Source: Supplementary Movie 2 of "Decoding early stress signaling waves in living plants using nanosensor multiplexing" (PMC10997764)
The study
The authors infiltrate near-infrared carbon-nanotube sensors for hydrogen peroxide (H2O2, a reactive oxygen species, ROS) and the plant hormone salicylic acid (SA) into leaves of living plants, and follow both molecules under different stresses.

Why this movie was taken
It is the bacterial infection case, one of four stresses filmed. A leaf of an intact 2-week-old pak choi plant carries H2O2 and SA sensors in separate spots divided by a secondary vein, plus an inert reference sensor, not shown as a panel. Xanthomonas campestris pv. campestris (Xcc) was syringe-infiltrated into the top half of the leaf, above the sensor spots, at t = 15 min (methods say about 10 min). Left panel (ROS): H2O2, black-purple-red-yellow-white, 0-50 µM. Right panel (SA): black to cyan, 0-40 µM. Colours are concentrations calculated from sensor quenching, not raw fluorescence; the leaf itself is not visible. 785 nm excitation, 30 s per original frame, about 4 h; printed clock apparently h:min. No length scale bar.

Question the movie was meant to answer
Do the H2O2 and SA signals change after infection, and if so when and where within each sensor spot?

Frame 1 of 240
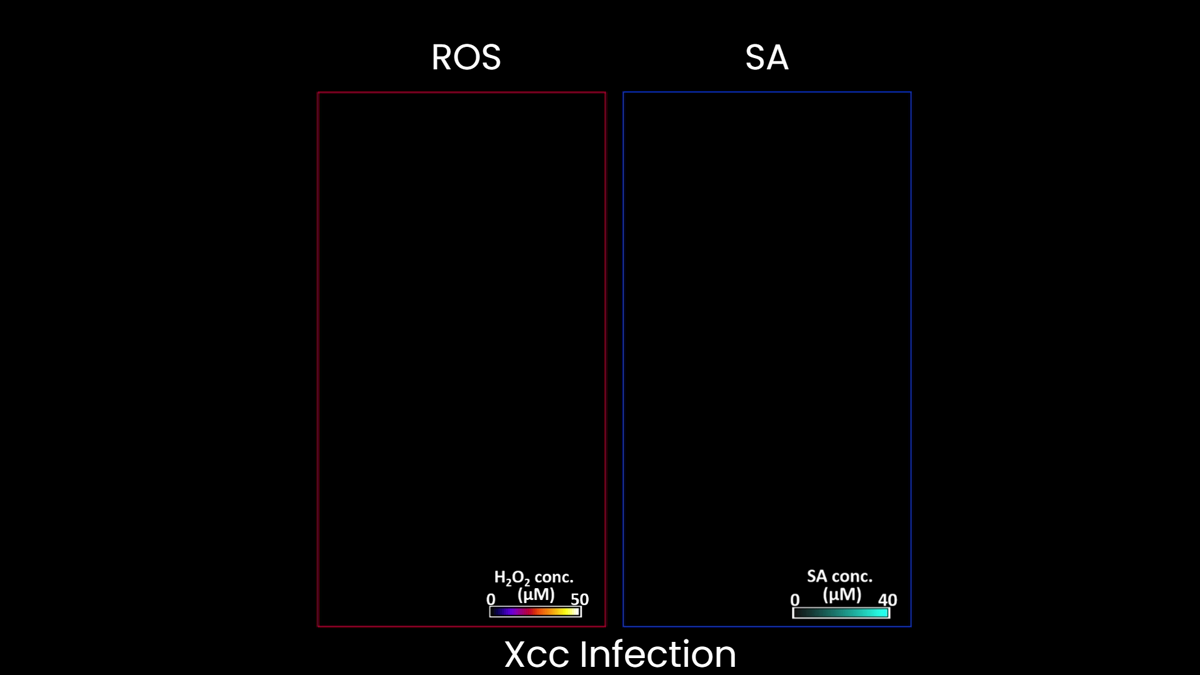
The system is the mesophyll of a living pak choi leaf, still attached to its plant, about to meet Xcc, the black rot bacterium of brassicas. Xcc normally enters through hydathodes or wounds and spreads in the xylem; the syringe will instead push it into the leaf's air spaces. In related plants such as Arabidopsis, surface receptors recognise bacterial molecules, and within minutes the plasma-membrane oxidase RBOHD makes superoxide outside the cell, which becomes H2O2. This signals to neighbouring cells and helps strengthen walls. SA generally follows more slowly, because its synthesis, which starts in chloroplasts, must be induced; it then switches on defence genes. The nanotube sensors dim when they bind their target, and the maps convert that quenching into concentration. Because the bacteria go in above the sensor spots, any response may have to travel there, and the pressure of infiltration could itself trigger some H2O2.

At present the leaf shows no H2O2 or SA signal: both maps sit at the bottom of their scales. This fits an uninfected leaf at rest, before inoculation, but means no measurable rise over the starting reference rather than true absence, since resting cells contain some of both. The spot outlines are also invisible, so responding and sensor-free tissue cannot yet be told apart.

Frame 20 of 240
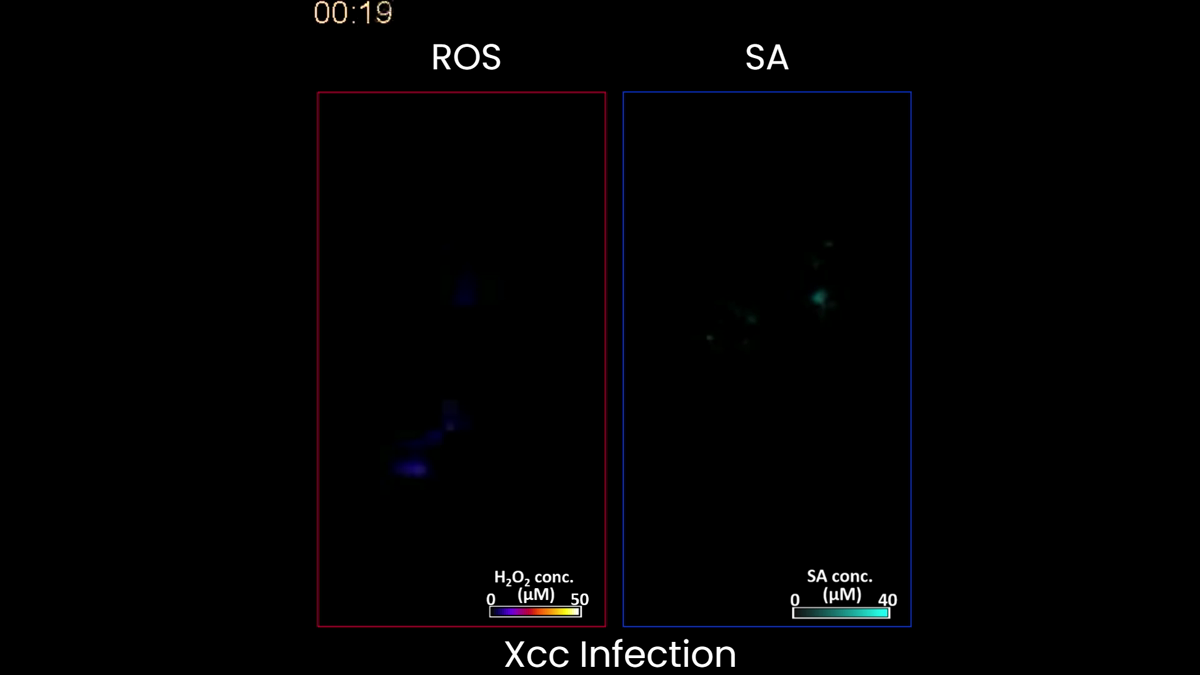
The leaf has begun to produce a weak, patchy H2O2 signal within minutes of inoculation: the map is empty at 00:17 and shows several low patches, near the bottom of the scale, by 00:19. The timing suits an early RBOHD-type burst, but the handling and pressure of infiltration could also cause it. The strongest patch lies farthest from the inoculated half, so these frames show no front of H2O2 diffusing from the bacteria; a relayed cell-to-cell signal or uneven sensor loading is more likely.

The SA sensor behaves differently: faint specks are already there by 00:10, before the stated inoculation at 00:15, fade by 00:13, and are joined by new ones at 00:14-00:16. By 00:19 one focus reaches about 13 µM, a third of the scale. Foci that start before the bacteria arrive cannot be a response to Xcc, unless inoculation came nearer the 10 min given in the methods, and they are too fast for induced synthesis. Small leaf movements, fluid shifts or sensor baseline noise are the best guess. Only the H2O2 rise clearly follows inoculation, and neither signal yet looks sustained or specific to Xcc.

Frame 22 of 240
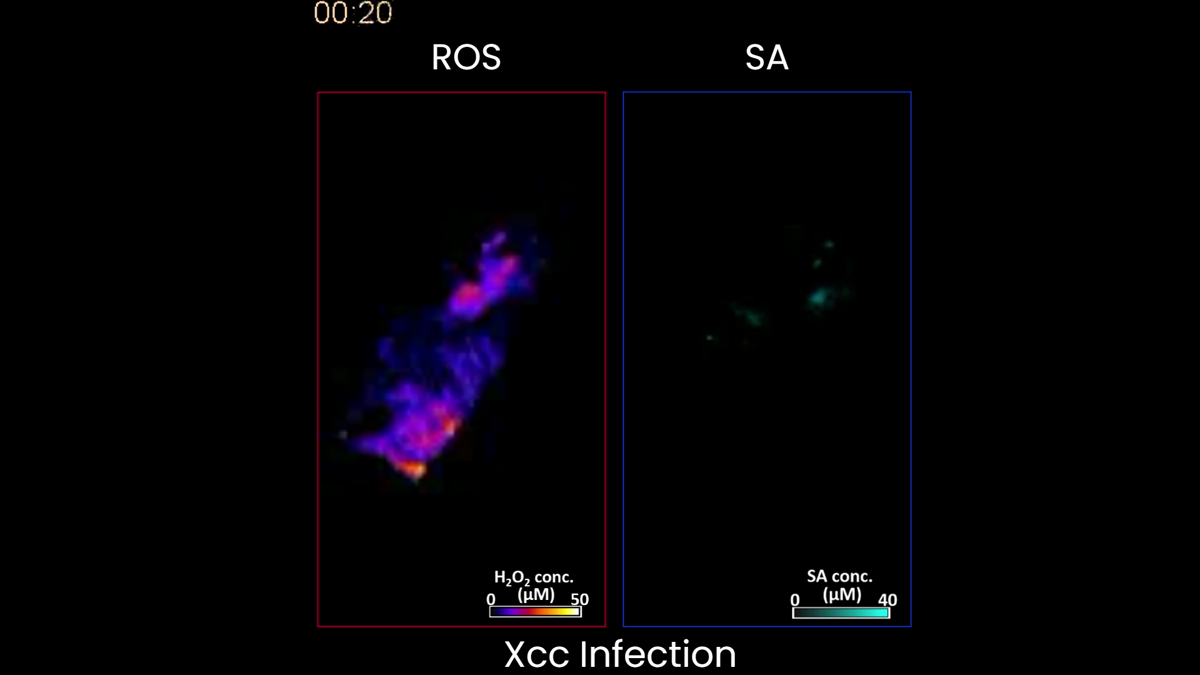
The leaf's H2O2 response has turned into a rapid burst, about five minutes after inoculation. Within roughly a minute, the isolated weak patches grow into a signal over much of the sensor-bearing tissue, reaching perhaps 10-20 µM in many places and about 30 µM or more at the margin farthest from the bacteria. Both ends rise first and the middle fills in later and more weakly, so H2O2 is not sweeping in from the inoculated half. Cells probably make it locally, through RBOHD-type oxidases triggered by a fast relay; in Arabidopsis, ROS waves travel centimetres per minute and could cross this spot too quickly to show a front. Uneven sensor loading could still shape the hotspots.

SA barely changes: its foci persist, slightly broader but still low. A general optical loss would probably have affected both sensors, so this favours a real H2O2 rise. Injection pressure remains as plausible a trigger as Xcc recognition.

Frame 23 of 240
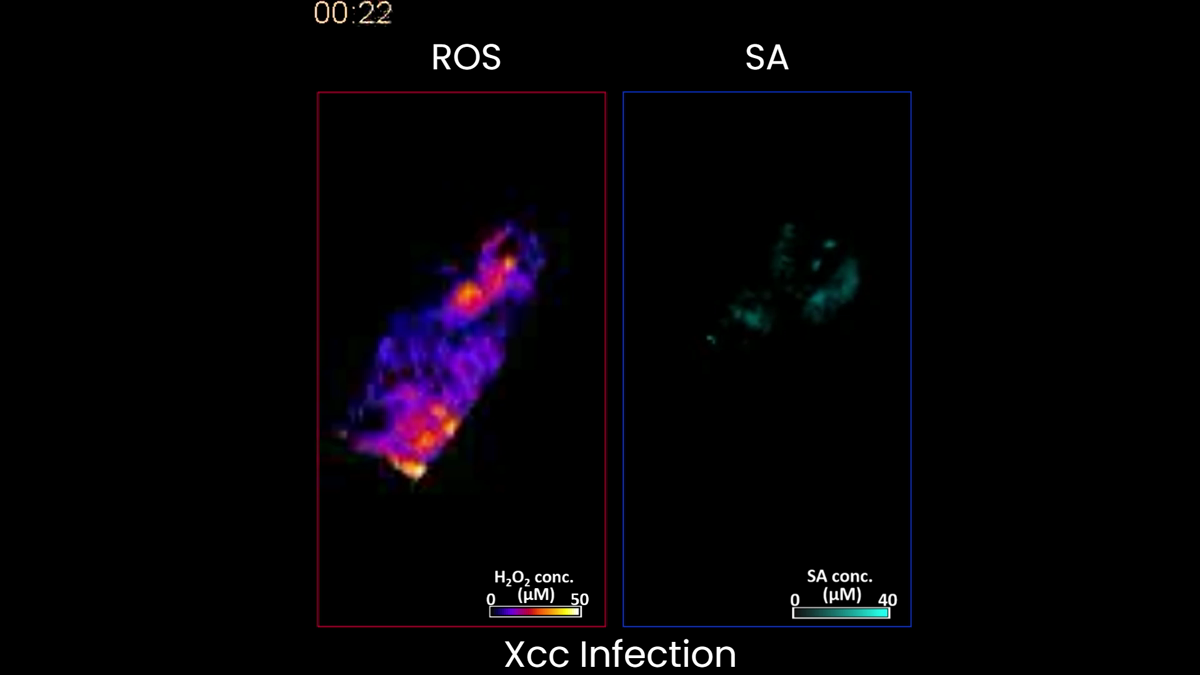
The leaf cells are still making H2O2 faster than peroxidases, catalase and other antioxidants remove it, so the burst climbs almost everywhere about seven minutes after inoculation. Existing hotspots intensify in place: the one nearer the bacteria rises from about 20 to 30 µM or more, and the far margin approaches the 50 µM ceiling, while the middle gains only modestly and small gaps stay low. This fixed pattern argues against bulk diffusion and fits continued local output, probably from RBOHD-type oxidases, though uneven sensor loading could produce the same map.

The SA signal now spreads too, from separate foci into a low band along one edge of its spot, with faint new patches opposite. Fresh synthesis remains unlikely this early; release of stored SA or fluid movement is a better guess. This weakens my earlier use of a steady SA sensor to rule out a shared optical change, although SA's rise is much smaller and patchier.

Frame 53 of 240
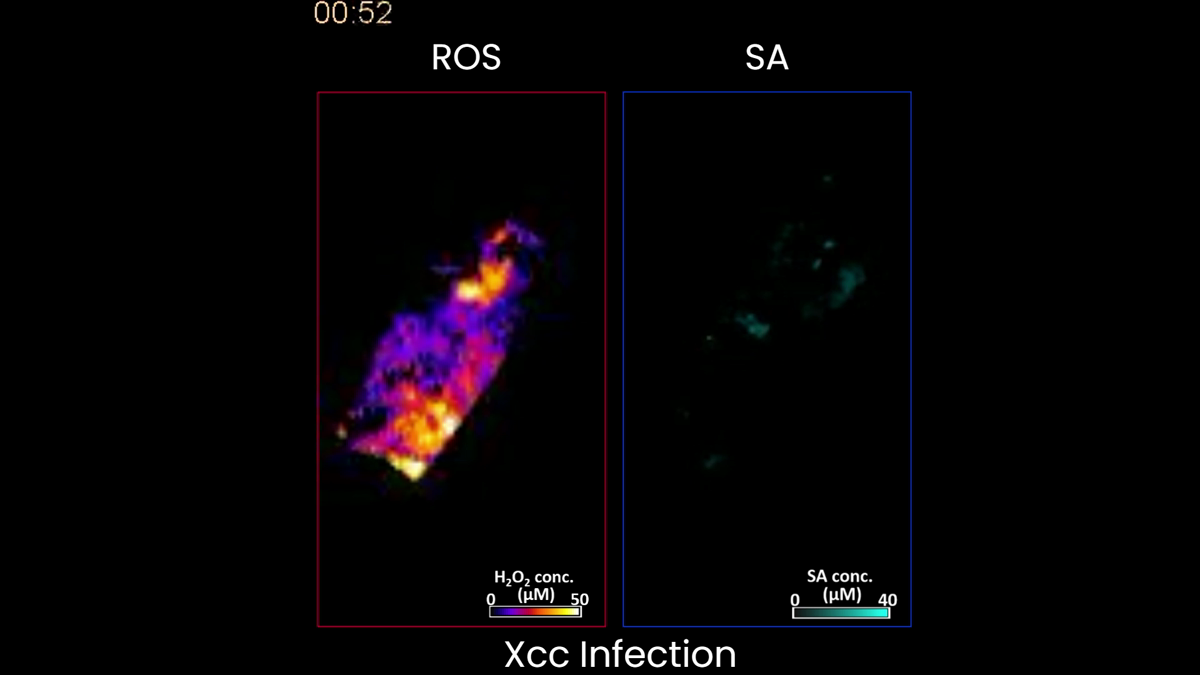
The leaf's H2O2 burst turns from a steep rise into a slow climb to its peak. About 80% of the final height is reached by 00:25, some ten minutes after inoculation; the hotspots then creep up until about 00:46, with the one nearer the bacteria reaching about 40-50 µM while much of the middle stays at 10-15 µM. H2O2 production by the cells is probably now nearly balanced by peroxidases and catalase, though slow sensor recovery would also hold the signal up, and the 50 µM ceiling hides any further rise. The hotspots hardly spread, which again favours local production or uneven sensor loading. From about 00:49 the total starts to fall, first at the outer edge nearest the bacteria, perhaps from local scavenging or a small leaf movement.

SA comes and goes in pulses: it fades by 00:28, returns at 00:31-00:34, almost disappears from 00:37 to 00:43, then returns weakly in the same places from 00:44, with a faint new focus at the far end. The earlier SA spread was therefore not the start of induced synthesis. Separate SA foci fade and return together within a minute or two while H2O2 stays high, so the flicker probably reflects something affecting the SA spot as a whole, such as fluid, movement or signal normalisation, more than metabolism in individual cells.

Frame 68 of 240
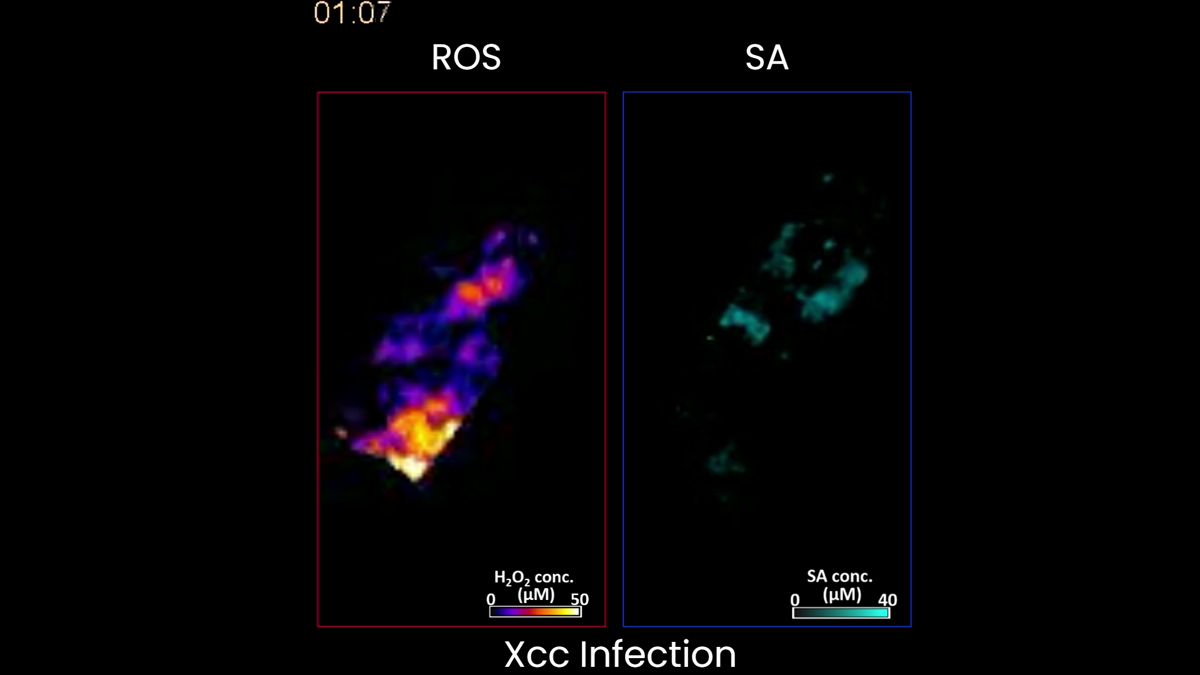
The leaf is now clearing H2O2 from much of the sensor spot while SA begins its first sustained rise, about 40-50 minutes after inoculation. H2O2 falls mainly before about 01:01, then more slowly: the middle drops from 10-15 µM to about 3 µM on average, and the hotspot nearer the bacteria falls from 40-50 µM to about 25-30 µM. RBOHD-type output there has probably dropped below removal by peroxidases and catalase. The far end does the opposite: its interior edges up to about 34 µM by 01:03, well below the ceiling, before slipping slightly, and its margin stays saturated. Cells at the far end therefore keep producing H2O2, or scavenge it less, for some ten minutes after the rest have turned down. So the plateau I described was short-lived except there, and slow sensor recovery cannot explain all of it.

SA strengthens and broadens around existing foci, reaching perhaps 15-20 µM in the half nearer the bacteria and staying weaker at the far end. Early induced synthesis is now plausible, possibly promoted by the preceding H2O2, but sequence alone does not prove cause. The opposite trends argue against simple shared dimming, though leaf movement remains possible.

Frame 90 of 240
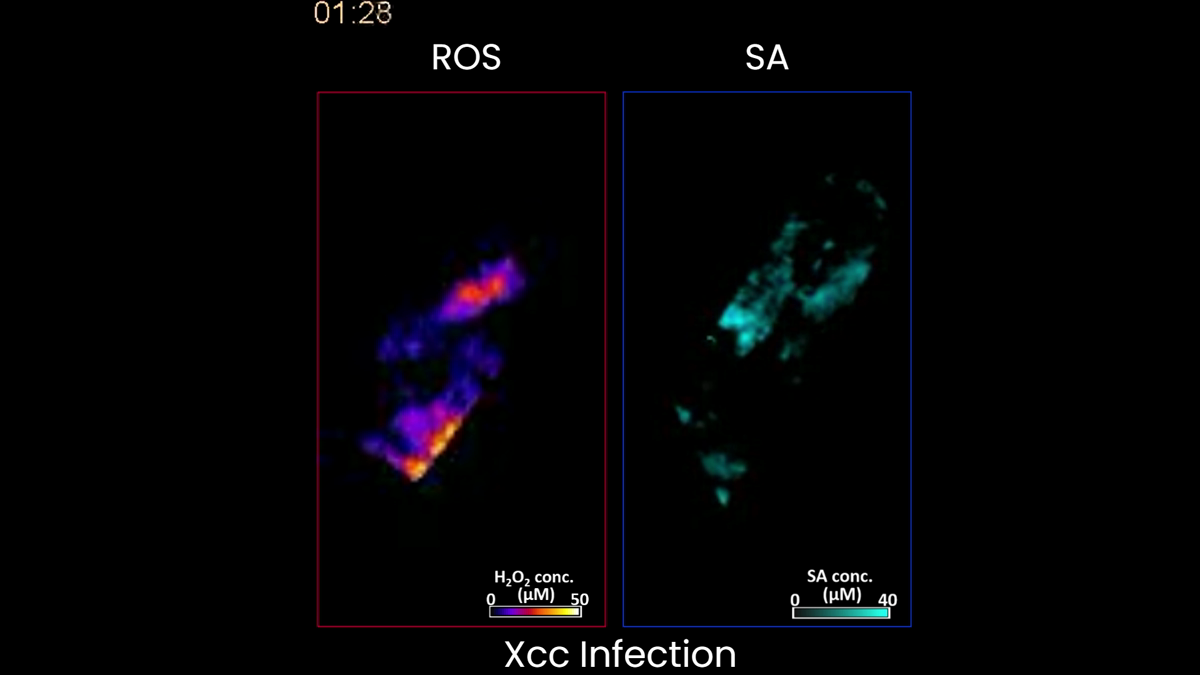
The leaf is ending its H2O2 burst while SA builds up, a little over an hour after inoculation. H2O2 now falls at the far end too: its interior halves from about 30 to 15 µM within three minutes, by 01:10, and the margin then leaves the ceiling more slowly, reaching roughly 30-40 µM. The middle sinks below 5 µM on average, while the hotspot nearer the bacteria barely declines, at about 25 µM. Removal by peroxidases and catalase probably now exceeds production in most places. The abrupt first drop could include a small leaf movement, and the persistent straight margin may be an edge artefact or the place where a vein bounds the infiltrated tissue.

SA strengthens more gradually, with a brief shared dip around 01:20. Foci in the half nearer the bacteria merge into a band by about 01:13, and the strongest patch nears the top of the scale by 01:28; the far-end foci rise later. This sustained growth makes induced synthesis more likely, and the order suits a signal spreading from the infected half, though uneven sensor loading or sensitivity could also stagger it.

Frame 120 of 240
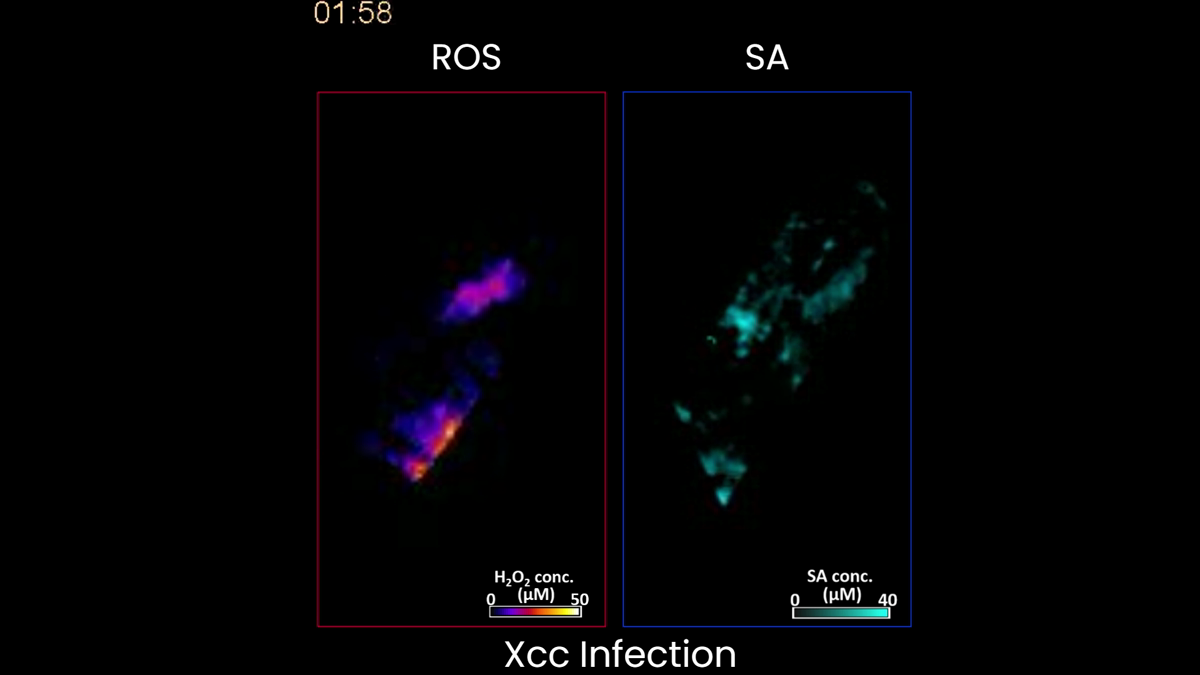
The leaf keeps clearing H2O2 while SA peaks, partly retreats and redistributes, about 75-105 minutes after inoculation. H2O2 falls steadily: one side of the middle is nearly empty by 01:49, and the hotspot nearer the bacteria, which seemed stable earlier, drops from about 25 to 15 µM. The far margin narrows but still holds perhaps 30 µM or more in places. With no second burst so far, peroxidases and catalase probably still outpace a waning oxidase output.

Total SA peaks at about 01:37 and then drops by roughly a quarter within some seven minutes. The band in the half nearer the bacteria thins and breaks up, most clearly by about 01:43, leaving a strong core. The far end goes the other way: its foci about double over the interval, and a patch between the two regions also strengthens. Cells that responded first may now be converting SA to glucosides, its inactive stored form in plants (PMC8150894), while later ones still accumulate it. The opposite local trends argue against uniform sensor drift, but fluid redistribution or leaf movement could contribute.

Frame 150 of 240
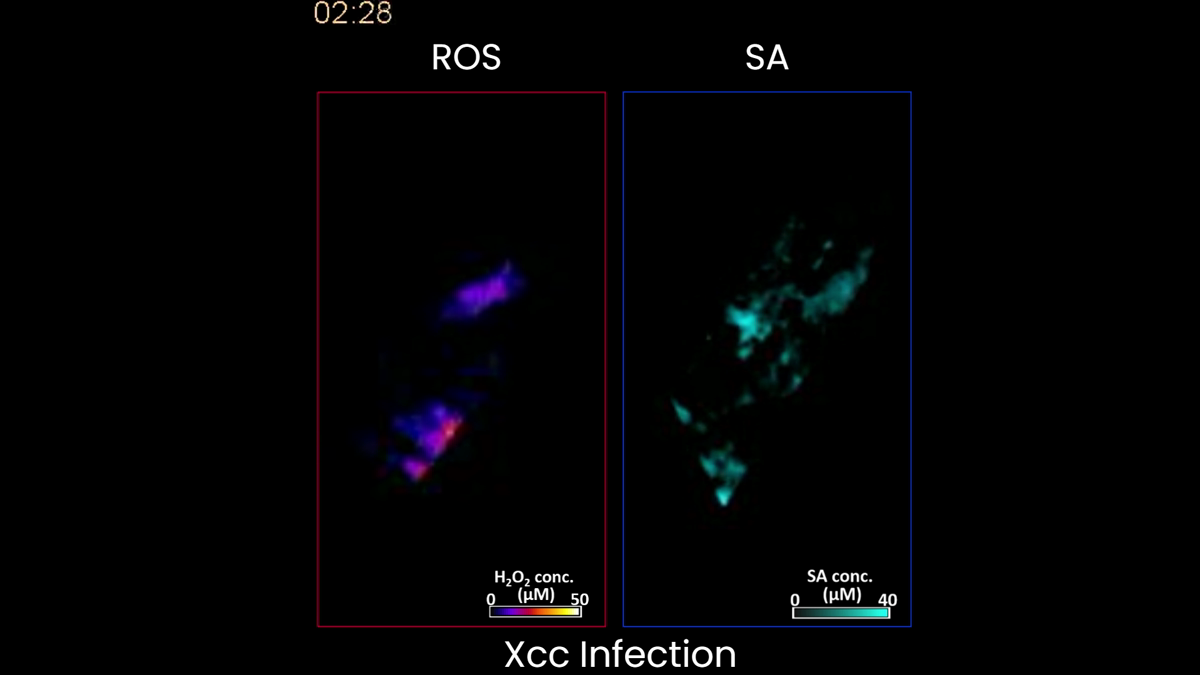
The leaf is in the slow tail of its H2O2 burst while SA holds a plateau, about 105-135 minutes after inoculation. H2O2 declines gradually: the hotspot nearer the bacteria falls from about 15 to 10-12 µM, the far margin from 30 µM or more to roughly 20 µM with a small hotter core, and the middle is almost empty. Cells probably now make little H2O2, and removal slows as less remains. No second burst appears. A later burst was long tied to recognition of bacterial effectors, but in Arabidopsis bacterial patterns alone give a weaker second apoplastic burst lasting from about 2 to 8 h (PMC10069903), so its absence so far says little about effectors and does not exclude a later one.

SA keeps its main core, side patch and most far-end tissue near their earlier levels, while the outermost far-end focus goes on strengthening by about a quarter and the faint foci nearest the bacteria fade, mostly by about 02:13. Synthesis probably balances conversion in most places. Because SA signal fell freely earlier, a stuck sensor is a less likely explanation. The shift of SA toward the far end has slowed but not stopped, and SA stays elevated without continued high H2O2.

